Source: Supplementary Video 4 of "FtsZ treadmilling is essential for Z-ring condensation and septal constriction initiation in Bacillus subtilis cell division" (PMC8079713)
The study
FtsZ is a tubulin-like protein whose short filaments form the Z-ring at mid-cell, where the bacterium divides. Filaments can move by treadmilling (adding subunits at one end, losing them at the other). The authors image FtsZ in live cells at different division stages, and test what treadmilling does using inhibitors and a mutant.

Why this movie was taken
It is part of the basic description of untreated cells, and shows rings the authors class as nascent, from septal intensity and diameter. The strain is SH130: FtsZ-GFP expressed from the native locus, with hag deleted so that cells do not rotate by flagellar motility. Grey level is FtsZ-GFP fluorescence. Rod-shaped cells stand upright in agarose microholes (VerCINI), so the division site is seen end-on as a ring. Four panels side by side show example rings. Continuous imaging, 1 s exposure, 1 frame per second; printed clock 0 to 119 s. Scale bar 1 µm.

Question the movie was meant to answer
How is FtsZ distributed around the ring at this stage, and how, if at all, does it move over two minutes?

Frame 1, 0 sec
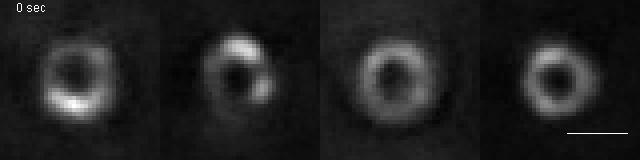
In these four upright *B. subtilis* cells, FtsZ is assembling the division ring, and its filaments are still spread unevenly around the mid-cell membrane. FtsZ binds GTP and polymerises into short filaments, which FtsA and SepF tether to the membrane. From other work, these filaments treadmill: GTP-bound subunits join one end and, after hydrolysis, leave the other, so the filament travels around the cell although each subunit stays put until it leaves. Bundling proteins such as ZapA help gather filaments into a band, which recruits the septal wall synthesis machinery.

The FtsZ-GFP signal reports local filament density. In the first cell, most FtsZ lies in one broad arc, with a weak patch nearly opposite; in the second, two separate patches sit on a faint ring. The third and fourth cells have more continuous rings with modest enrichments, so occupancy varies even within the nascent class. Every ring is roughly cell-wide with a dark centre, consistent with little or no constriction so far. Each patch probably holds several filaments, unresolved at this scale.

One frame cannot show motion. The next two minutes test whether patches travel around the circumference, as treadmilling predicts, or grow and fade in place through local exchange.

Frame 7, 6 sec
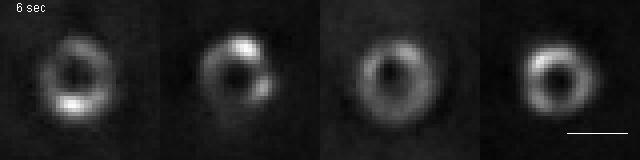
FtsZ is already redistributing within seconds, and in the fourth cell the main cluster travels along the membrane. Its peak shifts counterclockwise by roughly 0.15 µm in 6 s, about 25 nm/s, within the range reported for treadmilling FtsZ (15–50 nm/s; PMC11473364). The ring outline stays put, so whole-cell rotation is unlikely. The cluster also brightens, probably as filaments gain subunits or converge. A weaker patch on the same side creeps the opposite way, toward it, suggesting that filaments of both polarities share one ring.

In the first cell, the weak patch slides counterclockwise while the large arc loses FtsZ from one flank and concentrates around a nearly stationary peak. In the third cell, the left part of the broad arc travels about 0.15 µm counterclockwise while the right part stays, so a gap opens and two patches stand apart. The second cell's main clusters barely move, though the top one tightens; opposing filaments could hide motion there.

Treadmilling fits the travelling patches best, but uneven local gain and loss could still shift a peak over so short a time.

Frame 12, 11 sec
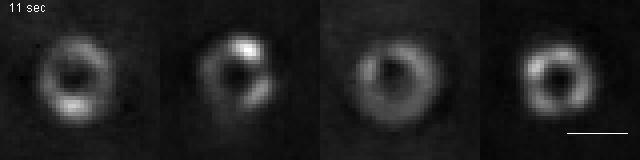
FtsZ clusters keep travelling around the membrane, and they now also split and stretch, as expected if each holds several treadmilling filaments. In the fourth cell, the leading cluster moves another 0.1 µm or so counterclockwise in 5 s, matching its earlier pace of about 25 nm/s. It leaves behind a separate patch at the top while FtsZ gathers on the opposite flank, so the arc has broken into spaced clusters.

The second cell's lower cluster now moves too, advancing clockwise and lengthening along the membrane, while the upper one stays nearly in place. This difference argues against simple cell rotation.

In the first cell, the large arc loses FtsZ, especially from one flank, without travelling far, probably by net filament disassembly or dispersal. Bleaching alone would not explain why the opposite patch strengthens and extends clockwise. That reverses the counterclockwise slide I noted, which was therefore not sustained movement. In the third cell the left patch has stopped travelling, and the right one spreads and weakens in place.

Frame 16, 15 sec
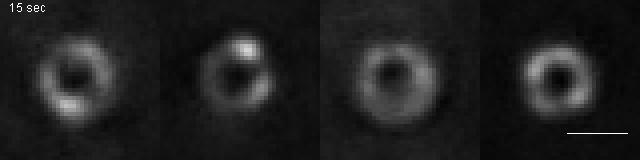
FtsZ is now mainly being redistributed by local gain and loss, with little travel of its densest clusters. In the fourth cell, the leading cluster dims and creeps only about 0.05 µm in 4 s, well below its earlier pace. FtsZ fills the gap behind it from about 13 s, so the patch it left at the top rejoins it as one arc. Filaments were probably added in the gap or spread into it from both sides, so clusters can merge as well as split.

The second cell's upper cluster loses signal almost in place, while the lower one withdraws from its clockwise end, so the advance I noted there was not sustained. Some shared dimming could be bleaching, but the first cell's ring gains FtsZ clockwise of its main cluster, whose peak edges the same way. The third cell's left patch disperses as the opposite flank strengthens, suggesting turnover. Treadmilling remains plausible, with opposing filaments perhaps cancelling net motion.

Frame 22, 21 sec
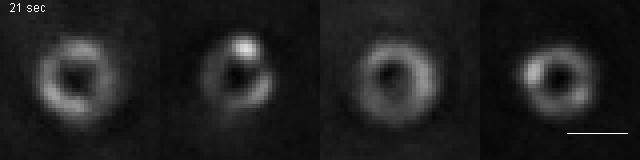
FtsZ now moves and spreads most clearly in the first cell, where its densest cluster extends clockwise along the membrane. The leading edge advances roughly 0.3 µm in 6 s, about 50 nm/s, while the rear largely stays put, so the cluster becomes a longer, dimmer arc. Treadmilling filaments probably run out from a slower or oppositely directed group, though new assembly ahead of it could contribute. The opposite arc meanwhile separates into a top patch and a fading side patch. Parts of one ring behaving so differently argue against rotation of the cell.

The second cell's upper cluster holds its place while the lower one lengthens clockwise again, resuming its earlier advance. In the third cell, FtsZ builds into a long arc on one flank, while a weaker patch on the opposite shoulder edges about 0.1 µm clockwise toward the top, near 20 nm/s. The fourth cell's merged arc proves short-lived: its top dims while FtsZ concentrates in the nearly stationary leading cluster. This selective brightening points to filament gathering or local growth, which bleaching cannot produce.

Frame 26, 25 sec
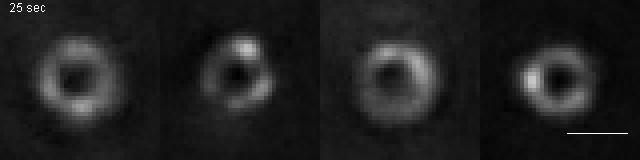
FtsZ clusters in the fourth and third cells are travelling again, at speeds expected for treadmilling. In the fourth cell, the leading cluster resumes its counterclockwise run, covering about 0.13 µm in 4 s, near 30 nm/s, and brightens as it goes. Its slowdown was therefore a pause, possibly while opposing filaments balanced one another. The patch across the ring dims and spreads slightly clockwise, so the whole cell is not simply turning.

The third cell's flank arc shifts counterclockwise by nearly 0.2 µm, about 40 nm/s, while the patch that has been edging clockwise from the opposite shoulder brightens near the top. The two therefore approach each other, as clusters of opposite-polarity filaments would.

In the first cell, the extended arc splits: FtsZ condenses into a compact cluster at its rear that edges counterclockwise, while a weaker patch stays on the flank. Filaments of opposite polarity pulling apart could explain this, as could loss of the middle. The second cell's upper cluster dims in place as its lower arc stretches further clockwise and begins to separate.

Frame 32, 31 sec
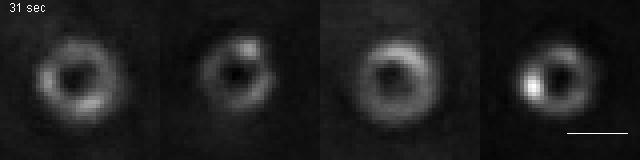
FtsZ clusters are now separating in one ring and merging in another, as expected if filaments treadmill in both directions. In the first cell, the compact cluster keeps moving counterclockwise while the flank patch slides clockwise, each by roughly 0.1 µm in 6 s. This sustained divergence strengthens the opposite-polarity explanation over simple loss of the middle, and rotation of the cell cannot produce it.

In the third cell, the two approaching clusters meet: the top patch edges another 0.1 µm clockwise by 28 s while the flank arc advances more slowly counterclockwise, and from about 29 s FtsZ fills the space between them. They become one arc as FtsZ thins at its rear. Filaments arriving from both sides probably fill the gap, though local assembly could contribute.

The fourth cell's leading cluster creeps another 0.1 µm or so counterclockwise, slower than its fastest run, and brightens markedly as the opposite flank dims. A compact patch also condenses at the top, so FtsZ is gathering locally. The second cell's upper cluster stays anchored and its lower arc fades without completing the split I noted, through net disassembly, bleaching or both.

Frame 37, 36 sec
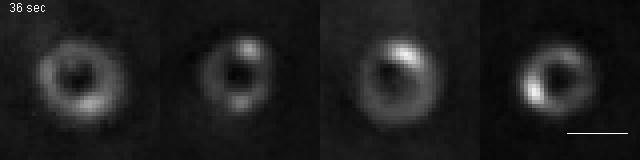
FtsZ in the third cell condenses from a long arc into one compact, bright cluster. FtsZ withdraws from both ends of the merged arc while the peak between them brightens by about a third and stays nearly in place. Both ends drawing in, after two clusters had converged there, fits opposing treadmilling filaments meeting, possibly held by bundling proteins such as ZapA, though end loss with growth between would look similar. Bleaching cannot produce this gain.

In the second cell, the lower arc was not simply lost, as I suggested. FtsZ fades from its flank and gathers at its clockwise end, shifting the peak roughly 0.3 µm in 5 s, perhaps by treadmilling plus rear disassembly. The upper cluster stays anchored, so the cell is not rotating.

In the fourth cell, the leading cluster creeps less than 0.1 µm counterclockwise and stretches along the membrane. In the first cell, the flank patch runs about 0.1 µm further clockwise while dimming, and the main cluster barely moves, so the two are still parting, now mainly through the weaker one.

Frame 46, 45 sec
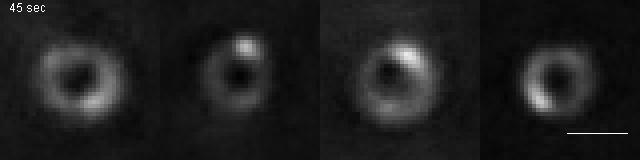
FtsZ clusters now mostly travel and spread, and their filaments keep redistributing between strong and weak parts of each ring. In the fourth cell, the leading cluster runs roughly 0.2 µm further counterclockwise in 9 s, about 20 nm/s, within the range expected for treadmilling. It dims and trails FtsZ behind it, while the top patch flattens into the ring, probably as filaments disperse or shorten.

In the first cell, FtsZ extends counterclockwise from the lower cluster along the flank, while the weak opposite patch keeps running clockwise by roughly 0.2 µm, near 25 nm/s, without further dimming. That patch has now travelled in one direction for about 20 s, which local gain and loss would not easily imitate, and the continued divergence again favours opposite-polarity filaments.

The second cell's lower cluster spreads back counterclockwise from about 39 s and then fades, so its clockwise shift was not lasting. The upper cluster persists in place, which makes uniform bleaching a poor explanation for the loss.

The third cell's condensed cluster stays put but dims somewhat after 39 s, while a weak new patch gathers across the ring from about 42 s, probably by local assembly or capture of filaments.

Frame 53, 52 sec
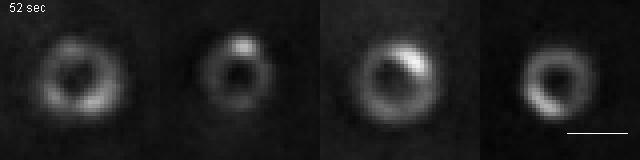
FtsZ keeps travelling around the membrane, with clusters in different rings moving in opposite directions. In the third cell, the condensed cluster leaves its resting place: its peak moves roughly 0.15 µm clockwise in 7 s, about 20 nm/s, while the cluster brightens and lengthens. The dimming I noted was therefore temporary, and treadmilling filaments probably lead the advance as more FtsZ joins. The patch across that ring creeps clockwise until 48 s, then disperses, so it did not mature into a lasting cluster.

In the fourth cell, the leading cluster continues counterclockwise at a similar pace but stretches into a longer, dimmer arc, as if its filaments advance at unequal rates.

In the first cell, the weak opposite patch slides roughly 0.3 µm clockwise and tightens, while a new patch gathers on the lower flank by 52 s; the lower cluster barely moves, which excludes rotation. The second cell's upper cluster stays essentially anchored, so slow net motion persists alongside directed travel.

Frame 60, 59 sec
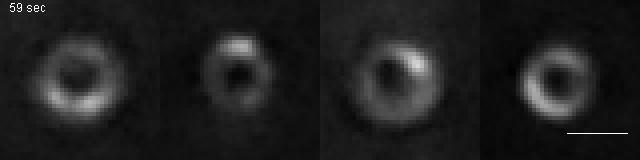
FtsZ is now redistributed more by gain and loss at cluster ends than by whole clusters travelling. In the third cell, the elongated cluster loses FtsZ mainly from its trailing end and shrinks to a compact spot, while its peak edges less than 0.1 µm clockwise. Disassembly at filament rears with little growth ahead would explain this. The slower pace means the earlier run was a burst.

In the fourth cell, the peak at the leading end dims and FtsZ strengthens behind it, so the arc's centre shifts back clockwise. A weak separate patch also gathers near the top. Clockwise-moving filaments or local assembly could produce this reversal, but uniform bleaching could not.

In the first cell, the opposite patch disperses, so its tightening was temporary. The lower cluster withdraws from the flank, condenses by about 56 s, then spreads clockwise toward the strengthening neighbouring patch, probably as filaments bridge the gap. The second cell's upper cluster broadens slightly counterclockwise and dims but remains largely anchored.

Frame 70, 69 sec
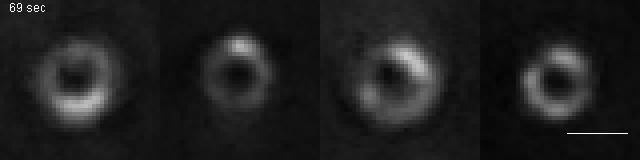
FtsZ clusters in the first cell converge and merge, completing the bridging I suspected. Its two lower patches start about 0.6 µm apart, draw together as FtsZ fills the gap, and form one compact, brighter cluster by 66 s. Filaments treadmilling toward each other would explain this, perhaps held by bundlers such as ZapA, though assembly in the gap probably contributes. By 69 s the merged cluster extends counterclockwise again, so convergence has not trapped all its FtsZ.

The fourth cell shows the opposite: its long arc thins and splits into flank and lower patches, while the top patch strengthens. This selective gain is redistribution that bleaching cannot produce, probably filament loss in the arc with gathering or growth at the top.

In the third cell, the compact cluster spreads back counterclockwise into a dimmer arc, so its clockwise travel did not continue; a weak patch appears across the ring from 67 s. The second cell's upper cluster tightens in place after about 64 s, while a faint lower patch comes and goes, again favouring local exchange there.

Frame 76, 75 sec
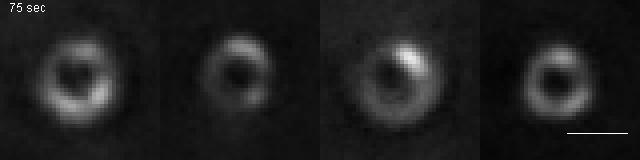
FtsZ in the first cell separates again, so the merger was brief. Within a second or two its peak shifts to the lower flank; that part then edges counterclockwise while the rest withdraws clockwise, leaving peaks about 0.6 µm apart. Opposing filaments passing through one another's region could explain this, though local loss between them would look similar. A patch also gathers at the top by 75 s, probably from weak FtsZ on the upper flank.

The second cell's long-anchored upper cluster now dims and extends clockwise, as a new patch builds on the lower flank from about 73 s. The anchored cluster can therefore release or extend filaments.

In the third cell, FtsZ leaves the clockwise end of the arc and concentrates near its counterclockwise end, while the weak patch across the ring disperses.

The fourth cell's lower patch travels counterclockwise by roughly 0.3 µm, about 50 nm/s, at the upper end of speeds expected for treadmilling, so loss at its rear may add to the shift. The flank patch disperses and the top one stays nearly in place, which argues against rotation.

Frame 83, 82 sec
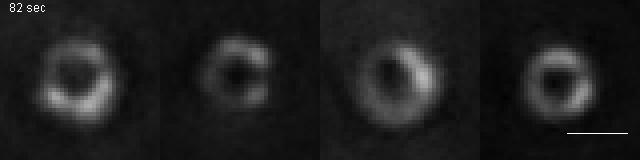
FtsZ in the third cell starts a clockwise run, reversing its recent gathering at the counterclockwise end. Its densest point creeps about 0.1 µm by 78 s, then shifts roughly 0.3 µm in 4 s, while a dimmer tail stays behind. That is fast for treadmilling alone, so filaments probably run ahead as the rear disassembles, together moving the peak. The loss at the old peak is too local for bleaching.

The second cell's long-anchored upper cluster carries on its release: its peak moves about 0.25 µm clockwise, leaving a weaker patch, while the lower flank patch stays put.

In the fourth cell, the lower patch continues counterclockwise by about 0.2 µm, near 30 nm/s, and brightens, so this is sustained travel consistent with treadmilling. The top patch spreads counterclockwise.

The first cell's lower-left FtsZ withdraws clockwise into a distinct patch, then from 80 s FtsZ fills the bottom between the separating clusters, through spread from the flank, local assembly or both.

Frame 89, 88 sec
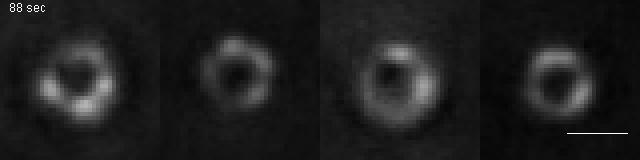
FtsZ in the third cell separates into two clusters travelling in opposite directions, strong evidence that this ring holds filaments of both polarities. The upper cluster runs about 0.2 µm counterclockwise in 6 s, near 30 nm/s, as treadmilling predicts. The flank cluster moves roughly 0.15 µm clockwise, mostly in the first 2 s, then slows and dims. The trailing tail I described was therefore not a static remnant, and the earlier fast peak shift probably included a change in which of two clusters was brighter.

In the first cell, FtsZ filling the bottom condenses into distinct clusters. The lower-left one moves about 0.15 µm clockwise while the right one holds its place, so filaments probably travel and the gaps lose FtsZ.

The second cell's clockwise patch fades as the top patch strengthens, so FtsZ's release was not lasting; reassembly or recapture there is likely. The fourth cell's lower cluster nearly stalls, ending its run for now.

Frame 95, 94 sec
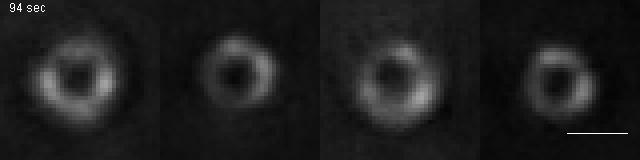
FtsZ in the first cell disperses from the bottom of the ring while clusters on both flanks persist. The bottom cluster, among the ring's brightest at 88 s, fades almost in place and is only a weak arc from about 92 s. That local loss is too selective for bleaching, so its filaments probably shortened, detached or spread into the neighbouring arcs. The left cluster lengthens and edges about 0.1 µm clockwise as the right one stays put.

In the third cell, the flank cluster continues clockwise by roughly 0.15 µm in 6 s, about 25 nm/s, consistent with treadmilling. The upper cluster dims and shifts slightly clockwise too, so its counterclockwise run was brief, and a weak patch gathers on the opposite flank from about 93 s.

The second cell's separate flank patches draw together into one brighter arc while the top patch stays, probably through convergence plus local assembly. The fourth cell's lower cluster edges back less than 0.1 µm counterclockwise and dims slightly, which only restores its position of about 80 s, so it is holding its place rather than resuming its run; the top arc contracts toward its counterclockwise end.

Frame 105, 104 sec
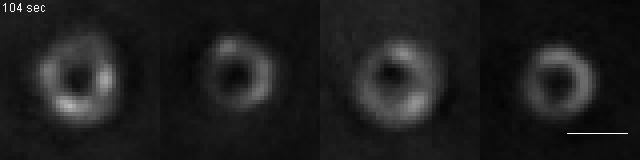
FtsZ in the first cell divides its left cluster between two diverging patches, again as expected for filaments of opposite polarity. The cluster dims by 96 s. From about 97 s, one patch separates toward the bottom and runs roughly 0.2 µm counterclockwise in 7 s, about 25 nm/s, brightening strongly after 99 s. The weaker part travels the other way, about 0.2 µm clockwise over the 10 s, so both move at speeds expected for treadmilling. The bottom of the ring, which lost FtsZ earlier, is thus repopulated, probably by arriving filaments plus growth or gathering, since bleaching cannot brighten a cluster. The right cluster wavers around its place, arguing against rotation.

In the third cell, the flank cluster continues clockwise by about 0.2 µm at roughly 20 nm/s, making this a sustained run consistent with treadmilling. The top patch holds still, and the weak opposite patch disperses.

The second cell's flank arc extends clockwise and dims as its top patch drifts less than 0.1 µm counterclockwise. The fourth cell's lower cluster spreads counterclockwise and joins the top arc, so its distinct cluster dissolves, probably through filament dispersal and filling of the gap.

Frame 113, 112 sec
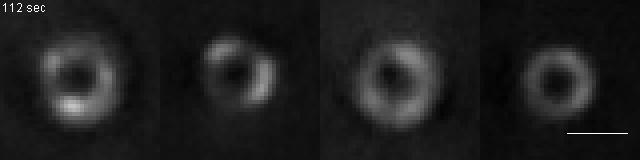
FtsZ in the first cell keeps its two left-hand clusters diverging: the weaker one runs another 0.15–0.2 µm clockwise in 8 s, near 20 nm/s, and tightens, while the bright bottom one creeps less than 0.1 µm counterclockwise. The right cluster trails FtsZ toward the bottom from about 107 s and then dims, probably as its filaments spread or disassemble.

In the second cell, FtsZ leaves the membrane between the top patch and flank arc, opening a gap by about 109 s. Both clusters brighten, and the top patch lengthens and shifts roughly 0.15 µm counterclockwise, near 15–20 nm/s, so it is no longer anchored. Opposing filaments pulling apart, or loss in the gap with growth elsewhere, would explain this; bleaching would not.

The third cell's flank cluster ends its clockwise run by about 109 s, fading and spreading, while the top patch extends slightly clockwise. In the fourth cell, FtsZ first gathers at the clockwise end of the top arc around 107 s, then dims there, leaving a more even ring, through filament dispersal, bleaching or both.

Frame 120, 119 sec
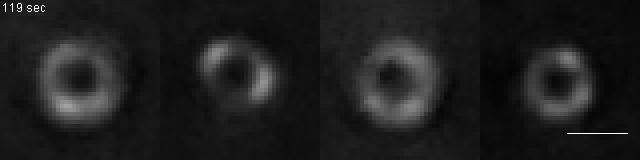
FtsZ is still remodelling every ring as the movie ends. In the fourth cell, a compact patch condenses at the top from about 115 s, edging clockwise as a gap opens beside the flank arc. The evenness I noted was thus temporary, and bleaching cannot produce this gain; filament gathering or local growth probably does.

In the first cell, the upper-left cluster extends clockwise but dissolves into the top arc, while the right one disperses. The bottom cluster dims and stretches counterclockwise by 116 s, then its peak returns about 0.1 µm clockwise, so its counterclockwise run is over.

The second cell's top patch edges less than 0.1 µm further counterclockwise, about 10 nm/s, and comes to rest after about 115 s, while the flank arc shortens. The third cell's top patch fades as weak patches separate below.

Over two minutes, FtsZ stays patchy, with stationary clusters beside bidirectional runs, and with pauses, mergers and dispersal. The rings show no clear narrowing, so the visible activity is filament reorganisation rather than constriction.

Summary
FtsZ forms short membrane-tethered filaments that, from other work, move by treadmilling: subunits join one end and leave the other. In these four cells, FtsZ-GFP reports where filaments gather around the division site. At 0 s FtsZ is patchy on a weaker ring. The fourth cell's main cluster then travels counterclockwise to the flank by 25 s and the lower side by 52 s. Its arc splits by 69 s, and a lower patch continues the same way until about 80 s, then stays in place until it dissolves near 104 s. In the third cell, two clusters approach from opposite sides, merge near 29–31 s and condense by 36 s; the cluster then stands almost still, moves clockwise around 52 s, and divides into two diverging clusters by 88 s. In the first cell, a weak patch runs about 0.8 µm clockwise between 26 and 52 s as the main cluster edges the other way and stops; later clusters merge at 66 s and separate again. The second cell keeps a nearly stationary cluster until about 70 s. No ring clearly narrows, so filaments reorganise without visible constriction.

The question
FtsZ is distributed unevenly and sparsely, in roughly one to four changing clusters on a dimmer, often continuous ring; its densest part is on average three to six times brighter than its weakest. Two behaviours coexist. Some clusters move around the circumference in both directions, typically at about 20–50 nm/s, and others stay within about 0.15 µm for tens of seconds; both also split, merge and fade. The movie answers the question partly. Directed motion is clearest in the fourth cell (0, 25 and 52 s), the first cell's clockwise patch (26–52 s) and the third cell's flank cluster (82–104 s); standing clusters are clearest in the second cell (0–70 s) and the first (36–60 s). The speeds match treadmilling measured elsewhere (15–50 nm/s; PMC11473364), and in the study's companion movie the inhibitor PC19 freezes the pattern around the ring, so the motion depends on FtsZ dynamics. Single filaments and subunit exchange are still unresolved here, so treadmilling is inferred. Four selected rings cannot show how typical this is, though other work also finds slower average FtsZ motion in nascent than in mature rings (PMC11473364).

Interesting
1. The second cell's upper cluster stays nearly in place for about 70 s, then partly releases. Opposing filaments may balance, filaments may lie obliquely or along the cell axis so that their movement is hidden end-on, or a local membrane site or bundlers may hold them. In simulations of FtsZ, misaligned filaments have almost no net velocity (PMC11473364). The persistence is clear, the cause uncertain. Single-molecule FtsZ tracking, side-on imaging of filament orientation, and imaging with FtsA or without ZapA could separate these.

2. Clusters meet with different outcomes: the third cell's converge and condense into one lasting cluster, while the first cell's merge near 66 s and separate within seconds. Opposing filaments may sometimes bundle and sometimes pass one another. I am fairly sure of both events but not that filaments crossed, since local loss looks similar. Kymographs with super-resolution imaging or sparse labelling could test this, comparing strains lacking or overproducing ZapA.

3. The fourth cell's counterclockwise activity covers more than half the circumference by about 80 s, with pauses. Either one filament group persists or successive groups share a direction. I am fairly sure of the bias but not of continuity, because the arc splits. Photoconverting the leading cluster and measuring directional bias across many rings could test this.

